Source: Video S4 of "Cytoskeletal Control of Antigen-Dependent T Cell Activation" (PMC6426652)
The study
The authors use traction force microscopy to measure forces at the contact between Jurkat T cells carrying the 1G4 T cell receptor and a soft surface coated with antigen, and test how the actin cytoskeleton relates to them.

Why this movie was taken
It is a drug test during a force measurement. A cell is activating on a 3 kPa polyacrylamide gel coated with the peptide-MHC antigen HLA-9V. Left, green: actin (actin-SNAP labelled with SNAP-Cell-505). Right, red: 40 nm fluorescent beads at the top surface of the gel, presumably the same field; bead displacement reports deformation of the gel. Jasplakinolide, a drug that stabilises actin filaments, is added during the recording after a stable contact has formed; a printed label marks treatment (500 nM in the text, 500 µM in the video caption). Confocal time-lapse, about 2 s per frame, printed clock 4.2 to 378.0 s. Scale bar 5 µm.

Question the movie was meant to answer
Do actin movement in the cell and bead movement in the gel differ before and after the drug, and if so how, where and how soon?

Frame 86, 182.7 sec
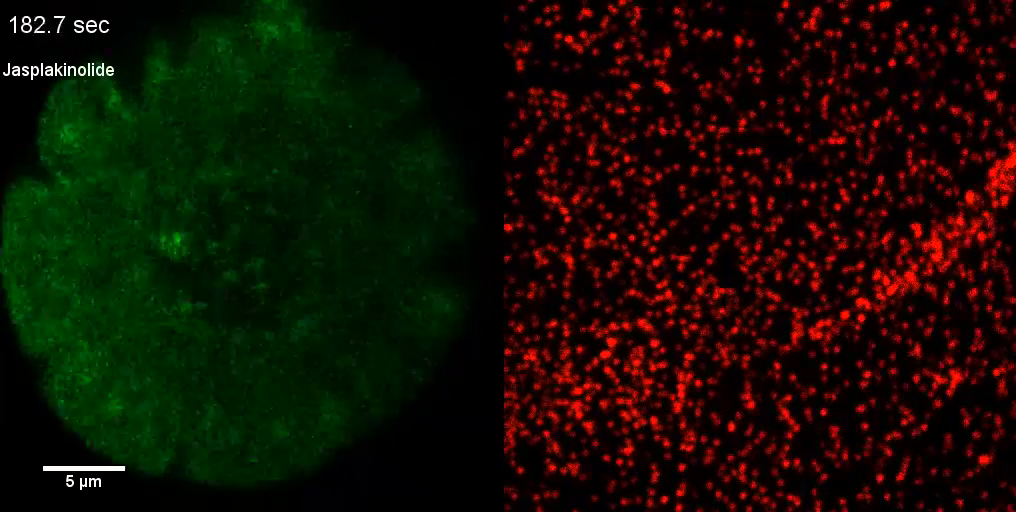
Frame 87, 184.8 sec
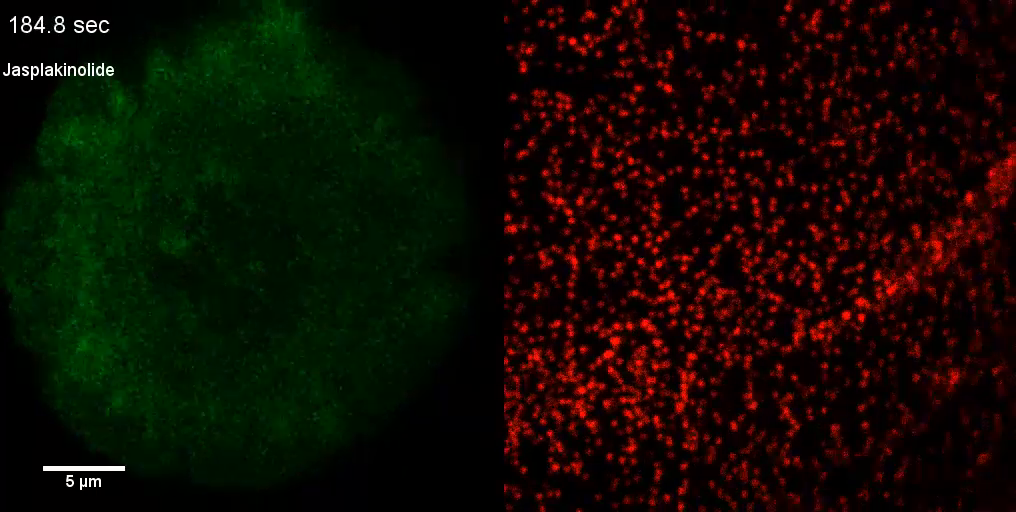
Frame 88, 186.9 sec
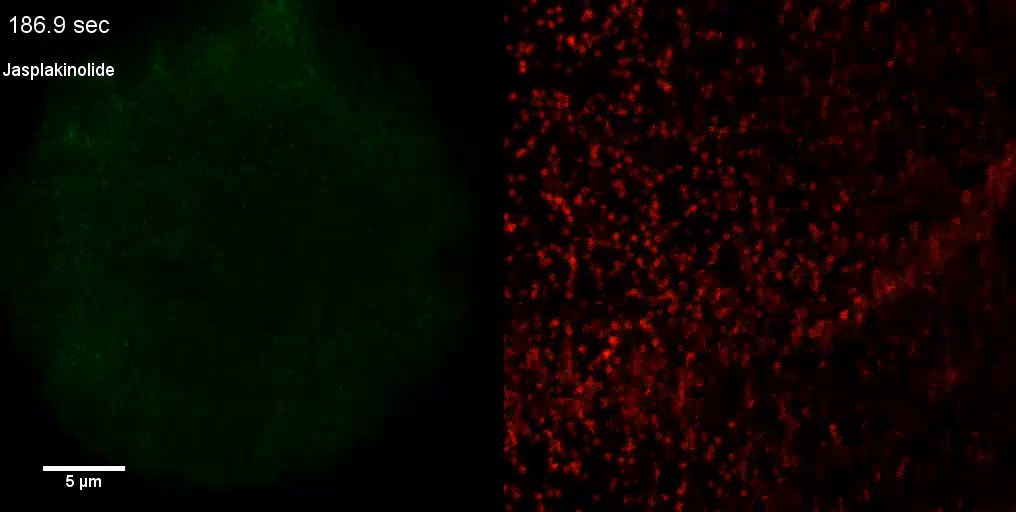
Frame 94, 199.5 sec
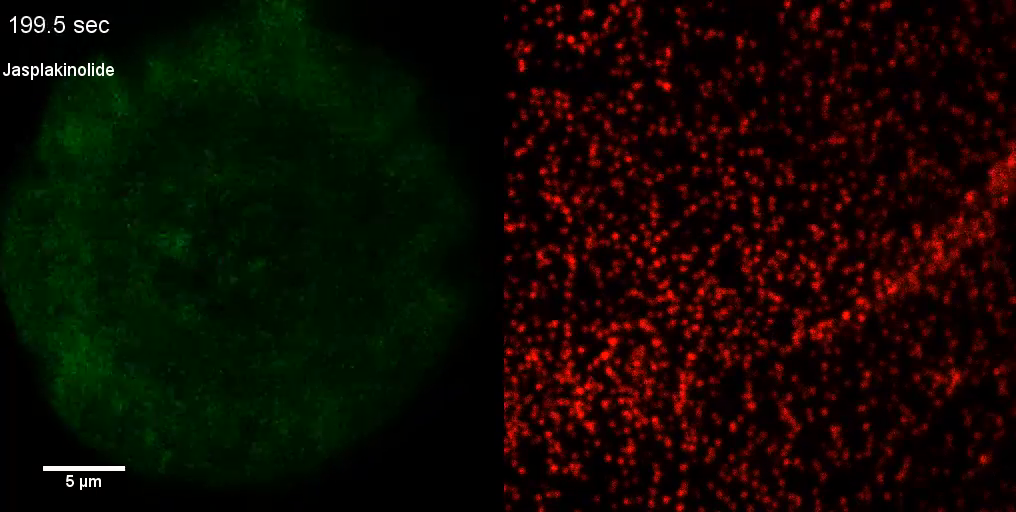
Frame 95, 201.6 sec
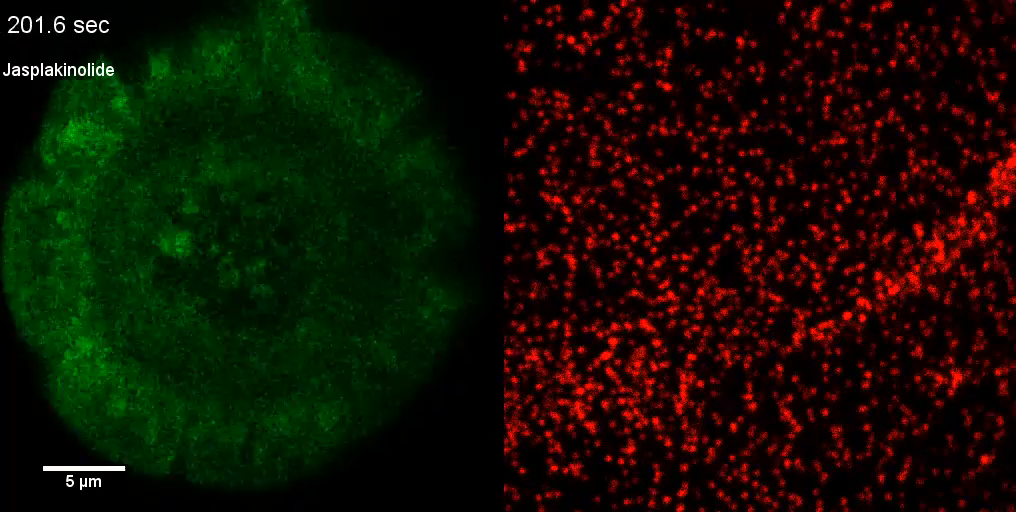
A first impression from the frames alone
An actin-poor ring appears within about 19 s of the arrest, although the drug should block filament loss. Seen: at 182.7 s the actin band grades smoothly into the middle of the contact. At 199.5-201.6 s a faint concentric dark ring separates a rim a few micrometres wide from an inner actin zone. It deepens to about 227 s and lasts to 378 s. Paradox: jasplakinolide stabilises filaments, so fast loss is unexpected. At the last measured flow of about 40 nm/s, inward transport for 10-20 s moves actin less than 1 µm, while the ring looks roughly 2 µm wide. Guesses: (a) the rim network tears from an inner contractile network; (b) filaments there are already coated with cofilin and poorly protected; (c) the membrane lifts in an annulus; (d) the refocused plane cuts a curved contact differently. The ring forms in the poorly focused interval, so (d) is serious, but it then persists through later focus swings.

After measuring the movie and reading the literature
Dark actin ring deepens after filament-freezing drug
In one T cell given a filament-stabilising drug, a faint gap already present between the outer actin rim and the inner actin zone becomes a clear dark ring, mostly because the rim brightens around it; the paper's own figure shows a similar ring in a second cell, and a similar gap also deepens in a cell given a different drug.

What the claim most needs is missing: there is no z-stack, membrane or myosin label, vehicle addition, or second jasplakinolide movie. Cause is untested.

A T cell spread on antigen builds a fast-flowing actin rim, the lamellipodium, around a slower inner network. The first reader saw a dark ring open between them within about 19 s of jasplakinolide and found this odd, because the drug protects filaments.

In this one measured cell the contrast is real. The ring index falls from 0.89-0.92 in baseline to 0.73 in frames 105-117, below every earlier window in 19 of 23 angular bins. But a shallow minimum is there before the drug in 4 of 4 sectors. Rim brightening accounts for much of the change: the rim gains in 4 of 4 sectors, while the ring's own signal falls clearly only at the left. Loss of filaments is therefore not shown, and the paradox largely dissolves. As a trough with a brighter zone on both sides, it outlasts baseline to the end in 2 of 4 sectors; contrast to the rim lasts in 4 of 4.

Focus remains a fair worry. Frames 87-94 are blurred and hide both onset and arrest. Blurring in the plane weakens a trough, but that does not test a changed height. After refocus contrast grows further in 3 of 4 sectors; at the right it is complete at once, as focus would predict. Better support is a second cell on glass in Figure 2A, which shows the annulus at 220 and 300 s, by eye. Figure 2G's dark band is probably this same cell. The text passages read do not comment.

Before the drug actin moved at 50-62 nm/s at 4 um depth and 19-30 nm/s at 6.4 um; afterwards it nearly stopped. The ring lies where fast flow met slow. My preferred reading, at 0.45, is that the frozen rim holds its actin while the border is no longer refilled. Pulling away of the inner network is less likely, since its peak moves only about 0.2 um at the left.

One control goes against specificity. In the Y27632 cell a dark inner margin exists before drug and also deepens, from about 18-26 % to about 43-46 %, in one band of rows of a moving cell. So deepening may follow any such disturbance.

Growth cones given jasplakinolide also show depleted and enriched actin zones (PMC3281045), though there the edge empties. Three likely T cell precedents could not be opened. The feature is modest, already illustrated in the source, and without a settled mechanism.

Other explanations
(a) Focus or section-height change, 0.15 alone and likely a contributor. For: onset sits in blurred frames; bead mean afterwards is 6-11 % below frames 61-78 and 2-7 % below 80-86; index tracks green brightness after the drug at the right (r -0.75) and upper right (-0.66), less at the bottom (-0.41) and left (-0.07); contrast at the right is complete at refocus; deepening in the Y27632 cell fits any disturbance at addition. Against: in-plane blur weakens a trough (baseline 0.861 to 0.931), but that does not model a changed height; at equal brightness post-drug points lie below baseline clearly at the left, with slight overlap at right and bottom (plot); further deepening in 3 of 4 sectors; a glass cell shows the ring. (b) Inner actomyosin network pulls away, 0.15. For: growth-cone precedent. Against: inner peak moves about 0.2 um at the left, none clear at the bottom, within baseline scatter at the right (7.4-9.2 to 8.9), slightly at upper right; inner flow is near zero after refocus. Motion during frames 87-94 is unseen. (c) Membrane lifting, 0.1, untestable here. (d) Cofilin-coated filaments escape the drug: untested; an abstract reports that jasplakinolide blocks the F-actin-cofilin interaction (PMC2654150). (e) Probe competition: unlikely, the label is actin-SNAP. (f) Bleaching: uniform bleaching would not raise rim-to-ring contrast. (g) Drift: up to 2.1 px on an axis, about 0.16 um combined, in the sampled frames. Remaining 0.15: other or mixed.

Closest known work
Nearest opened: PMC3281045 (passages). 500 nM jasplakinolide in Aplysia growth cones slows flow, depletes peripheral actin (myosin-dependent) and accumulates actin in the transition zone. Same: depleted and enriched zones despite stabilised filaments, so the paradox has precedent. Differs: depletion at the leading edge over minutes; here the rim keeps its actin and the minimum is behind it. Left as new: only the position of the minimum, in a T cell, already illustrated in the source's Figure 2A. Also opened in passages: PMC4956410 (T cell lamellipod/lamella, calcium-driven depolymerisation), PMC5560663 (separate dSMAC and pSMAC networks; GFP-actin labels arcs poorly, a caution for actin-SNAP), PMC6156151 (halted flow stops signalling). PMC6624021 searched, no match. PMC2654150 abstract opening only. Likely direct precedents (Babich 2012, Yi 2012, Murugesan 2016) did not turn up in searches, and the ids tried were not in the open collection, so an earlier report cannot be excluded.

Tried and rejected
In-plane blur as sole cause, without excluding a height change. Drift by bead registration. Large inward transport, by depth-resolved flow and peak positions, except within frames 87-94. Upper-left sector dropped (printed label). Onset within frames 87-94 abandoned as unmeasurable. Figure 2A could not be measured because the figure file was not available to scripts. Withdrawn from my first version: that the ring keeps deepening after refocus everywhere (3 of 4 sectors), that it is a lasting two-sided annulus (2 of 4), that part of the ring is shown actin loss (1 of 4), and that deepening may be specific to jasplakinolide (a Y27632 cell shows it too).

